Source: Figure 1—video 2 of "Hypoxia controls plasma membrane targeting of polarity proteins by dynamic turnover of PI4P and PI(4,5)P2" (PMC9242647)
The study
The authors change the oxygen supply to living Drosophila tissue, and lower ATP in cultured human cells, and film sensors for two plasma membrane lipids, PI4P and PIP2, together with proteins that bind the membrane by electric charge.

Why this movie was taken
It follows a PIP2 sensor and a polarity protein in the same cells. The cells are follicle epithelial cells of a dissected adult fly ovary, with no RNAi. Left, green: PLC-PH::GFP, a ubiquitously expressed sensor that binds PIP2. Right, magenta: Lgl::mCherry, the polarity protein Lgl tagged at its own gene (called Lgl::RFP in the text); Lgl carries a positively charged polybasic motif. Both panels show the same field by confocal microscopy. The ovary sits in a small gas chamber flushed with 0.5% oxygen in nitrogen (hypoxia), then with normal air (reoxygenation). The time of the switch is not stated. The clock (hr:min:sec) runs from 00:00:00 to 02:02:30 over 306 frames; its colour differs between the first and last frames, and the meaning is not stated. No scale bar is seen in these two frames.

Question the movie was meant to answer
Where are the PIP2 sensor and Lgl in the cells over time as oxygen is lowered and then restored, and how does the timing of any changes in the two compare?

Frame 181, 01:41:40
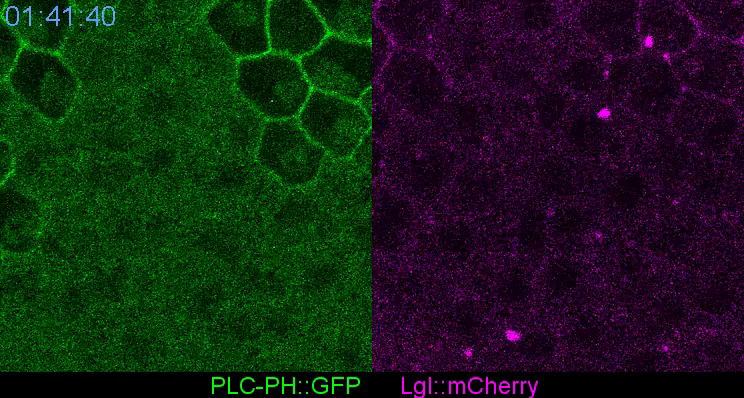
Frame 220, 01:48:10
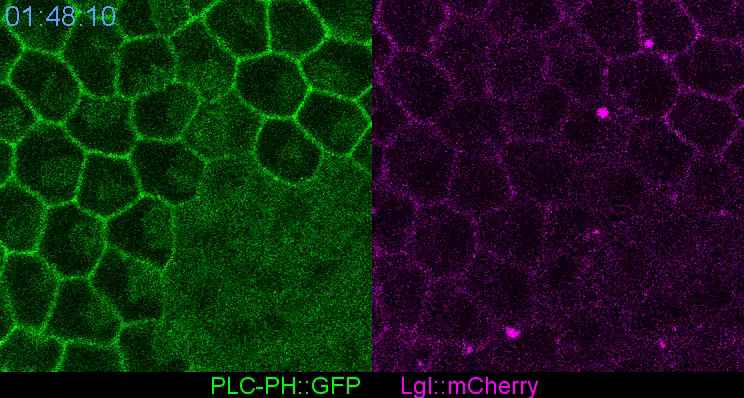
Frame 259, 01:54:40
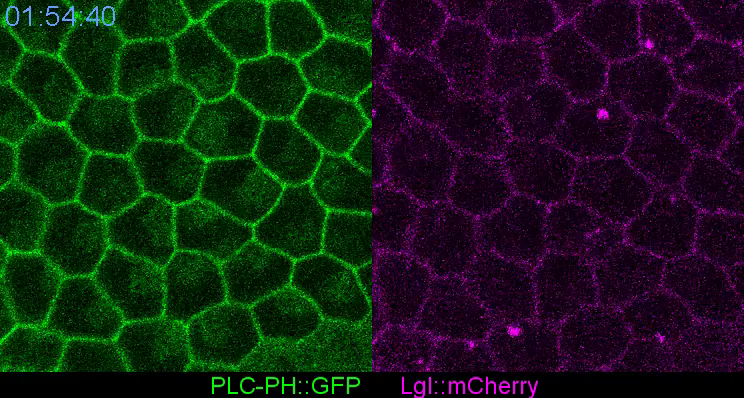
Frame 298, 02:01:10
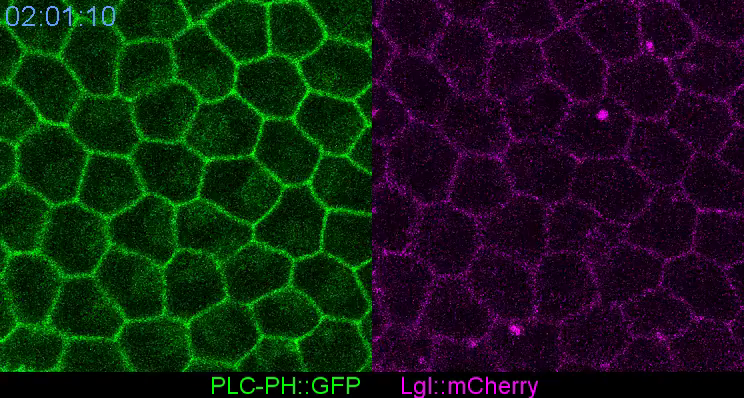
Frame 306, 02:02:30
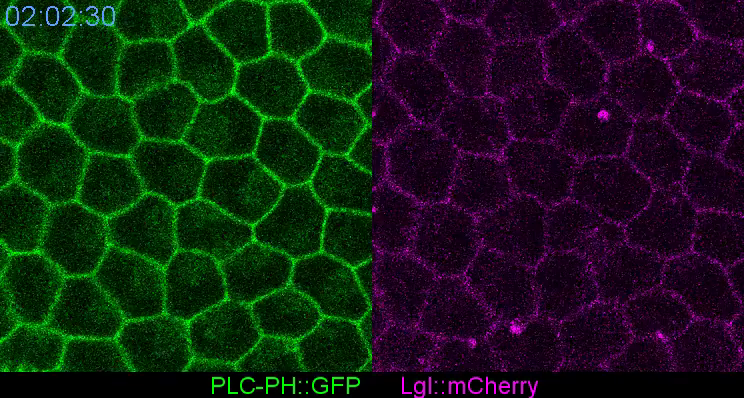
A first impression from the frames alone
PIP2 is lost gradually and together but returns as an all-or-none switch in single cells. Frames: PLC-PH::GFP outlines fade over about an hour in nearly every cell at a similar pace. On return, each cell gains a full outline and clears its cytosol within a minute or two, beside neighbours that remain fully depleted for minutes. Inference: recovery may cross a threshold (cellular ATP, kinase restart, or a self-reinforcing PI4P-to-PIP2 step), whereas loss simply tracks turnover. The background predicts loss and return, but not this asymmetry. An alternative is that oxygen falls slowly but returns as a steep local step.

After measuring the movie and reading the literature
Membrane lipid fades slowly, returns abruptly per cell
When oxygen is removed, a membrane lipid sensor leaves the membrane of fly follicle cells together over about 50 minutes, but when air returned in this movie each of 20 measured cells cleared the sensor from its interior in under three minutes at its own moment; why is untested, and normal lipid synthesis restarting is the simplest answer.

The cause of this asymmetry cannot be settled here: no movie shows ATP and PIP2 in the same follicle cell, or a slow return of oxygen. What follows is what is seen.

Follicle cells starved of oxygen lose the PIP2 sensor from their membranes slowly and together. In 17 cells the cytosolic signal takes about 51 minutes to go from 10% to 90%, with midpoints differing by 4 minutes (SD). The return differs. The first measured cell is halfway 14 minutes after air; 20 of 20 cells clear their cytosol within 2.7 minutes (median 1.55), at moments spread over 12 minutes.

One part fails. The outline is not complete in a minute or two: junctions gain part of their signal with each cell, then brighten for several minutes. This is a fast step with a slow tail, not a strict flip.

Repeats are mixed. Clearing took 3 minutes or less in 12 of 12 cells of one other wild-type movie, in 7 of 9 normal cells of the PI4KIIIα movie, but in only 10 of 20 normal cells of the noisy rbo movie. A model-free measure gives 4.95 minutes for those nine cells. Slow loss was measured alongside in two movies, one of them a single drug-treated human cell.

A switch is not required. Fly photoreceptors rebuild PIP2 with a half-time near 40 seconds and a later slow phase (PMC4712823), which alone predicts about two minutes. Recovery may run at normal speed, while loss is slow because little drains the lipid. Staggering would then reflect energy reaching cells at different times.

A threshold remains open but weak. In 10 of 10 PI4KIIIα-RNAi cells, nuclear RFP that leaked out in hypoxia begins to re-enter 2 to 3 minutes before PIP2 clears, and clearing stays steep. Yet this energy gauge is indirect, correlates only weakly with PIP2 timing (p=0.06), and normal cells cannot be gauged. In one human cell, PIP2 finished returning when the ATP sensor was a third of the way up. Against a switch, 0 of 14 rbo-RNAi cells are steep, and the PI4P sensor returns gradually in one movie.

The paper says loss is gradual and recovery rapid, and Figure 1 shows recovered beside depleted cells, but its graphs average unaligned regions with unequal time steps. No switch is discussed in the passages read. PIP5K bistability is known in vitro.

What is new is the per-cell width and stagger. The decisive test is a single-cell ATP sensor imaged with PLC-PH during a slow oxygen ramp.

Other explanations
1. Lipid-intrinsic threshold (PIP5K feedback or PI4P build-up), about 15%. AGAINST first: 0 of 14 rbo-RNAi cells recover steeply (median 7.2 min); edges pass through intermediate levels. FOR: in 10 of 10 PI4KIIIα-RNAi cells nuclear RFP re-import begins (median 5.6 min of air) 2.0-3.2 min before PIP2 clearing starts, and clearing is no less steep than in 9 WT cells. Weaknesses: re-import is an indirect energy proxy with no WT equivalent; its onset relates only weakly to PIP2 midpoint (rho 0.61, p=0.06); WT cells start clearing at 4.8 min, before RNAi cells start re-import (5.6), so position in the wave and a later energy return in RNAi cells are not excluded; the cytosolic green peak is also later in RNAi (7.1 vs 4.4 min). PIP5K feedback and bistability are shown in vitro (PMC9470164).
2. Steep per-cell ATP or mitochondrial restart, or a steep local oxygen step, about 15%. FOR: sequential sharp onsets. AGAINST: oxygen alone should equalise between touching cells faster than minutes (inference); RNAi cells lag their neighbours by 3.4 min at the midpoint.
3. Sensor artefact, about 10%. PLC-PH saturates and also binds IP3, so a graded lipid rise may look sharper. FOR: cytosol clears before edges finish. AGAINST: in Fig1-v1 the PI4P sensor is steep (2.5 min or less) in 10 of 12 cells and leads PLC-PH in 12 of 12; Lgl follows in the main movie. But in Fig1-v3 the PI4P sensor looks gradual.
4. Focus, drift, bleaching or display: not the cause. Recovered and depleted cells share single frames; drift was under a few pixels from about frame 180, though larger earlier.

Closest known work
Nearest: PMC9242647 (source; opened): same slow loss and fast return, with mixed recovered/depleted cells visible; not quantified per cell in what I read. PMC4712823 (opened): Drosophila photoreceptor PIP2 resynthesis t1/2 ~40 s with a later slow phase; same fast-then-slow refill, but after light, not hypoxia. PMC9470164 (opened): PIP5K feedback and bistable PIP patterns, in vitro only. Not opened: PMC11405805 (PIP5K feedback), PMC10482388 (PIP4K restrains PIP5K). One search on single-cell ATP in reoxygenation found nothing closer. Left as new: per-cell recovery width and its stagger, about 50 min against 1.6 min.

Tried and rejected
First per-cell tracing used one registration for the whole movie and misplaced cells in the loss phase; replaced by separate registrations. Membrane/cytosol ratio gives a recovery width of 7.1 min, much longer than the cytosolic 1.55; it is confounded by edges shared with unrecovered neighbours, but real slow brightening contributes too. Loss sigmoid fits hit their bounds, so model-free times were used. Early-losing cells recover late: not supported. Lgl fits in Fig1-v3 too noisy; several nuclear-RFP fits in Fig5-v3 failed. First script for Fig1-v3 crashed and was rerun. Clock steps for other movies were estimated from displayed times. HEK is one hand-placed region in one cell. Loss widths were not measured in Fig1-v1 or Fig5-v3.

